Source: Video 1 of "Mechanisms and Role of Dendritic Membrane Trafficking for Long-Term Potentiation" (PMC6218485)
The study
The authors review, and test with live imaging of cultured rat hippocampal neurons (18 to 21 days in vitro), what membrane trafficking in dendrites contributes to AMPA receptors at synapses during long-term potentiation (LTP).

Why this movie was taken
It is the control, a dendritic segment of a neuron without tetanus toxin; a companion movie shows a neuron in which toxin blocks regulated membrane fusion. Top: SEP-GluA1 (green), an AMPA receptor subunit with an extracellular pH-sensitive tag, bright at neutral pH as on the cell surface and quenched inside acidic endosomes. Middle: soluble mCherry (magenta), a cell fill showing the shape of the dendrite and spines. Bottom: merge. After a baseline of about 5 min, a chemical LTP solution (glycine, no magnesium, no TTX) is washed in, then replaced by baseline solution; a white dot at bottom right marks the stimulus. Asterisks mark dendritic spines picked out by the authors. Spinning-disc z-stacks at 32°C, one image per min for 55 min; clock in minutes. No scale bar given.

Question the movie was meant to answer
Do the SEP-GluA1 signal and the shape of the spines change after the stimulus, where, and how does any change develop over time?

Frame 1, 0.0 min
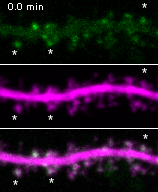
This dendrite of a mature hippocampal neuron receives its excitatory input mainly on spines, small protrusions whose heads hold glutamate receptors opposite a presynaptic bouton. AMPA receptors carry most of the fast current, and their number at the synapse largely sets its strength. From other work, receptors diffuse in the membrane, are trapped at the postsynaptic density, and cycle through endosomes. In LTP, calcium entering through NMDA receptors drives actin assembly, which enlarges the head, and exocytosis and capture of receptors, which add GluA1. The glycine, magnesium-free solution should open NMDA receptors at many active synapses at once, so the test is whether and where spines gain receptor and volume, and for how long.

At present the neuron is at baseline. mCherry, which reports volume, fills a thick, continuous shaft and much fainter spines, some with small heads on thin necks, others stubbier. SEP-GluA1 is weak and diffuse along the shaft but concentrated in some spine heads, including the three marked ones, so these synapses probably already hold surface receptors. Enrichment varies: an unmarked spine near the first marked one is among the brightest, while several others barely show. Some of the diffuse shaft signal may be receptor in the endoplasmic reticulum, whose neutral lumen does not quench SEP.

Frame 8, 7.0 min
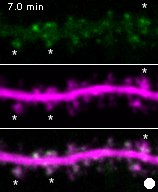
Within about two minutes of the stimulus, a few spines have enlarged abruptly while most have not. Spines are not perfectly still at baseline (the first marked spine loses some mCherry over the first few minutes), but the change that follows is larger and faster. Between 6 and 7 min the third marked spine swells: mCherry about doubles outside the shaft, in a broad head joined widely to it. The first marked spine also swells in that minute, its mCherry rising by roughly half into a broader head. The second is unchanged. An unmarked spine across the shaft is fuller too, but it began filling at 5 min and peaked at 6, so its swelling may be partly spontaneous.

This speed fits calcium entry through NMDA receptors driving rapid actin assembly. The patchiness probably reflects which boutons released glutamate, since glycine alone does not open the receptors.

SEP-GluA1 now covers more of both swollen marked spines, so their total rises modestly, but its peak is little brighter. New exocytosis, receptors diffusing in from the shaft, or existing receptors spreading over the larger head could each explain this. So far, volume grows more than receptor content.

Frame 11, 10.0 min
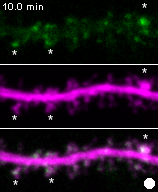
The third marked spine is now gaining GluA1 as well as volume. Its SEP-GluA1 peak rises from 8 min, while the head is still broad, and by 10 min it is the brightest spot on the dendrite. mCherry meanwhile goes from a ragged, spread-out head to a compact, dense one, perhaps as newly assembled actin is reorganised into a more stable network. Rounding up could concentrate existing receptors, but the earlier rise favours a real gain, by exocytosis from endosomes or capture of diffusing surface receptors.

The gain is local. SEP-GluA1 in the shaft falls by about a fifth from 7 to 9 min while mCherry holds steady, perhaps because calcium entry acidifies the cytoplasm and quenches receptor in the endoplasmic reticulum, or because the new solution alters pH.

The first marked spine stays enlarged and gains SEP-GluA1 too, to about 1.5 times baseline by 9 min, and briefly puts out a faint extension beyond its head at 8 to 9 min. The second is only modestly wider, with SEP-GluA1 spread over more of it. The unmarked spine across the shaft instead loses its fuller head and some SEP-GluA1; early swelling does not guarantee consolidation. Most other spines gain no receptor, so the response remains spine-specific.

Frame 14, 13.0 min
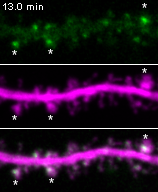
The second marked spine has now joined the first and third, and growth continues after the stimulus marker disappears at 11 min. The second changes from an irregular protrusion into a rounded, fuller head at 11 min, about 1.3 times its baseline mCherry, and reaches about 1.5 times by 13 min. The first, already swollen since 7 min, keeps its larger head. Growth that outlasts the stimulus suggests that signalling downstream of calcium, probably through CaMKII and small GTPases, is still driving actin assembly, although residual glycine solution could contribute.

The third marked spine expands again and extends outward, to about three times its baseline mCherry, so its compact form at 10 min was not yet a settled structure. Its SEP-GluA1 stays concentrated in one part of the head while mCherry fills the rest, as expected if receptors are trapped at a synaptic domain.

SEP-GluA1 spots in the first two marked spines are about 1.6 times baseline at 13 min. Because the receptor signal dips field-wide at 12 min, the rebound cannot be read as a burst of exocytosis; but shaft SEP-GluA1 is only back near baseline, so the spines' gain over baseline is real. In the second spine, receptor and volume rise together. Most unmarked spines still do not enlarge.

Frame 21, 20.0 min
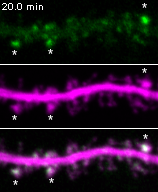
The third marked spine now gives up part of its volume but keeps its GluA1. Its mCherry-filled head rounds up into a dense ball by 14 to 16 min, then shrinks to 20 min, though it stays at about twice its baseline mCherry. SEP-GluA1 stays the brightest on the dendrite and now fills most of the smaller head; its brightest part reaches the display limit, so further gain or slight loss there could be hidden. A shrinking head could concentrate existing receptor, but lasting brightness as volume falls suggests retention, probably by trapping at the postsynaptic density. In single-spine LTP studies, an early volume peak likewise relaxes to a smaller, sustained enlargement, though within the first few minutes (PMC12456950).

The second marked spine peaks later, at 16 to 17 min with about 1.8 times its baseline mCherry, then narrows by 20 min yet keeps its receptor spot. In the first, the head thins at 15 to 16 min and refills by 19 to 20, without net growth, while SEP-GluA1 spreads across a wider part of it. Among unmarked spines, the bright one near the first marked spine and the one across the shaft from the third both dim, so sustained enrichment is not shared along the dendrite.

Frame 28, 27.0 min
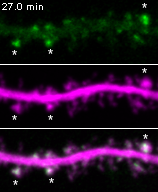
The potentiated spines are now in a maintenance phase: the third marked spine stops shrinking, and all three marked spines still hold GluA1 about 16 min after the stimulus marker disappeared. In the third, mCherry fills a rounded head, slightly fuller than at 20 min, so its earlier volume loss was relaxation to an enlarged state rather than collapse. From 24 min its SEP-GluA1 stretches from a compact spot into an elongated, at times two-lobed patch. Receptors may be spreading over the head or the synaptic domain may be reorganising, though a turning head could look similar.

The second spine condenses into a small, dense head by 25 to 27 min and keeps its receptor spot, probably as its actin network compacts. The first changes little.

A late responder appears among the unmarked spines: between the second and third marked spines, on the opposite side of the shaft from the second, one head condenses from 24 min, its mCherry rising by about half, and a SEP-GluA1 spot forms in it. It may be capturing receptor, or an existing spine may be turning into a more compact view; coming 13 min after the stimulus marker disappeared, it need not be a response to the stimulus. The unmarked spine across from the third also regains some SEP-GluA1. Receptor gain is therefore not confined to the marked spines.

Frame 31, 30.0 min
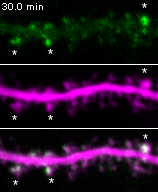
The maintenance phase continues: all three marked spines still hold GluA1 about 19 min after the stimulus marker disappeared, even as their heads keep reshaping. The third keeps the strongest SEP-GluA1, which draws back from an elongated patch to a more compact spot by 30 min, so the earlier spread was reversible. Its mCherry-filled head becomes somewhat smaller and less round, again without matching receptor loss.

The second spine's dense head lengthens and loses some central mCherry by 30 min while its receptor spot stays bright, so the compaction noted at 27 min was not a fixed end state. In the first, SEP-GluA1 extends sideways into two lobes from 28 min, probably as receptors redistribute with the changing head, although tilting could contribute.

The unmarked spine across from the third brightens to 29 min and dims again at 30, an ordinary fluctuation by its own record. The late-responding unmarked spine between the second and third keeps both its condensed head and its small GluA1 spot, so it has now held receptor for several minutes. Receptor retention in the marked spines probably depends on synaptic anchoring that tolerates continuing actin turnover.

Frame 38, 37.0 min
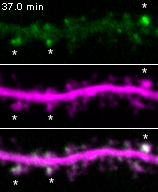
The potentiated spines are starting to differ in how well they keep receptor. The third marked spine remains the strongest: its SEP-GluA1 patch is elongated toward the spine base at 31 to 33 min, when it is also somewhat weaker, and briefly again at 35, then gathers into one compact, bright spot by 37 min, inside a rounded mCherry-filled head. Receptors probably keep redistributing around a stable synaptic trap, though head tilt could contribute.

The second spine still holds a receptor spot, but it is dimmer than at 30 min, by about a fifth, in a head that stays narrow and is now close to its baseline size. Because the third spine stays bright, uniform bleaching or focus loss is an unlikely explanation; partial endocytosis or escape of receptors by diffusion is more plausible. The first keeps its GluA1, with the two lobes less distinct by 37 min, in a head that remains broad.

The late-responding unmarked spine between the second and third reaches its brightest SEP-GluA1 at 31 to 36 min, nearly twice its baseline, then fades from 37 min, so it captures receptor but may not keep it. The unmarked spine across from the third regains some SEP-GluA1 from about 33 to 34 min, so its receptor content continues to fluctuate rather than settle.

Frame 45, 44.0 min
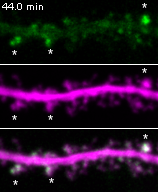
The marked spines remain potentiated, and the second partly reverses its decline. From about 38 to 40 min its mCherry-filled base and head broaden slightly, and by 44 min it is a little fuller than at 37. Its SEP-GluA1 stretches toward the shaft and is at least as bright as before. The dimming at 37 min was therefore a fluctuation rather than the start of a lasting loss; receptors recycled from endosomes or diffusing in from the shaft could restock the spine.

The first spine loses about a fifth of its mCherry at 38 to 39 min and regains only part of it by 44, yet its GluA1 does not fall in step: it separates again into two lobes, clear at 40 and 44 min. Two receptor domains could share one head, but two overlapping spines would look similar. The third keeps the brightest SEP-GluA1 in a head of nearly constant size.

The late-responding unmarked spine between the second and third loses most of its SEP-GluA1 by 39 to 40 min and recovers only partly at 44, so its capture lasted some 15 min. The unmarked spine across from the third rounds up, but its receptor signal stays weak and variable. About 33 min after the stimulus marker disappeared, strong receptor retention remains confined to few spines.

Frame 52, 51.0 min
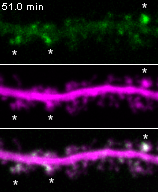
The potentiated spines still hold GluA1 about 40 min after the stimulus marker disappeared, but they maintain it differently. The third keeps the strongest SEP-GluA1 in a compact, rounded mCherry head, so its synaptic trap remains effective through small changes in shape.

The second spine pulls closer to the shaft and becomes shorter and squatter by 51 min. Its SEP-GluA1 stays bright and forms a streak reaching toward the base from about 48 min. Receptors may be moving between spine and shaft membrane, or recycling near the base, though a tilting spine could also produce the streak.

The first is the weakest keeper: its outer GluA1 lobe dims from 48 min by about a quarter to a third while the inner one persists, and by 51 min its mCherry begins to resolve into two small heads, one under each lobe. Local receptor loss from the outer head is plausible, though earlier fluctuations leave its duration open.

The late-responding unmarked spine between the second and third turns from a dense head into a broader, fainter one, and its remaining GluA1 falls back near baseline, so here receptor loss accompanies dispersal of the head. In the marked spines, by contrast, reshaping has not emptied the synapse.

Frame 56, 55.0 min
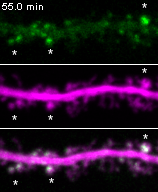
The marked spines end the recording still holding GluA1, about 44 min after the stimulus marker disappeared, so the receptor gain outlasts the early swelling. In the second spine, the SEP-GluA1 streak gathers into a compact spot in the head from 53 min, leaving a weaker spot near the base, as mCherry rounds into a dense head. Receptors are probably being re-concentrated at the synapse as actin reorganises, though a spine turning upright could look similar. Its volume is now only slightly above baseline, while its receptor spot is nearly twice as bright.

The first spine's mCherry resolves two small heads from 52 to 55 min, each with its own GluA1 spot, which favours two neighbouring spines or a split head over two domains in one broad head. The outer spot stays clearly weaker than the inner one, so its receptor loss has not been made good.

The third keeps the strongest GluA1 in a head still about twice its baseline mCherry. Across the shaft, the unmarked head loses its compact form without gaining receptor. Lasting enrichment is thus spine-specific, but this control alone cannot show whether it required exocytosis.

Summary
Dendritic spines hold AMPA receptors opposite presynaptic boutons, and in LTP they can gain both volume, through actin assembly, and receptors, through exocytosis and capture. At baseline, this neuron's SEP-GluA1 was already concentrated in some spine heads. Within about two minutes of the stimulus, by 7 min, the first and third marked spines swelled abruptly; the third's GluA1 peak rose from 8 min and was the brightest on the dendrite by 10 min, and the first's rose by about half by 9 min. The second spine rounded and filled out from 11 min, peaking at 16 to 17 min, after the stimulus marker disappeared at 11 min. The third spine shrank from about 16 to 20 min, staying about twice its baseline mCherry, yet kept its GluA1. To 55 min, all three marked spines held receptor while their heads reshaped and their GluA1 patches stretched, split or gathered. Synaptic trapping with continued actin turnover probably explains this. One unmarked spine gained GluA1 from about 24 to 37 min and lost it; most others remodelled without lasting enrichment.

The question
Yes, both change, but only in some spines. The third marked spine shows it best: abrupt swelling at 7 min, GluA1 gain at 8 to 10 min, about three times its baseline mCherry at 12 to 15 min, partial shrinkage by 20 min, and a GluA1 spot at least 2.5 times baseline to 55 min (its brightest part reaches the display limit). The first swells by about half at 7 min and gains GluA1 by a similar fraction, then redistributes it into two lobes, the outer one weakening from 48 min. The second enlarges to about 1.8 times by 16 to 17 min and returns close to its baseline size after 30 min, while its receptor spot stays nearly twice as bright. The movie answers clearly for the third spine and partly for the dendrite: it shows one segment and has no unstimulated series. It cannot tell exocytosis from lateral diffusion; the toxin movie tests the need for regulated fusion.

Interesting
1. Receptor gain and volume start close together but part later. In the third spine the GluA1 peak lags swelling by about a minute; in the second they rise together, yet volume relaxes while receptor stays. Structural growth may help start capture while anchoring maintains it. I am fairly sure of the later separation, less of the initial order. Measure both signals at faster intervals in many spines, with actin assembly blocked or postsynaptic density anchoring disrupted.

2. The first spine's GluA1 separates into two lobes, and from 51 min mCherry shows two small heads. This could be a dividing head, a new spine or two neighbours moving apart. I am unsure; super-resolution imaging with PSD-95 and presynaptic markers, or correlative electron microscopy, would distinguish these.

3. An unmarked spine between the second and third condenses at 24 min, nearly doubles its GluA1 by 31 to 36 min, then loses it as the head disperses. This may be capture without stable anchoring, a late spontaneous event, or a spine turning in view. Confidence is moderate that the signal changed, low on the cause; compare unstimulated dendrites, block endocytosis, and potentiate single spines by glutamate uncaging.

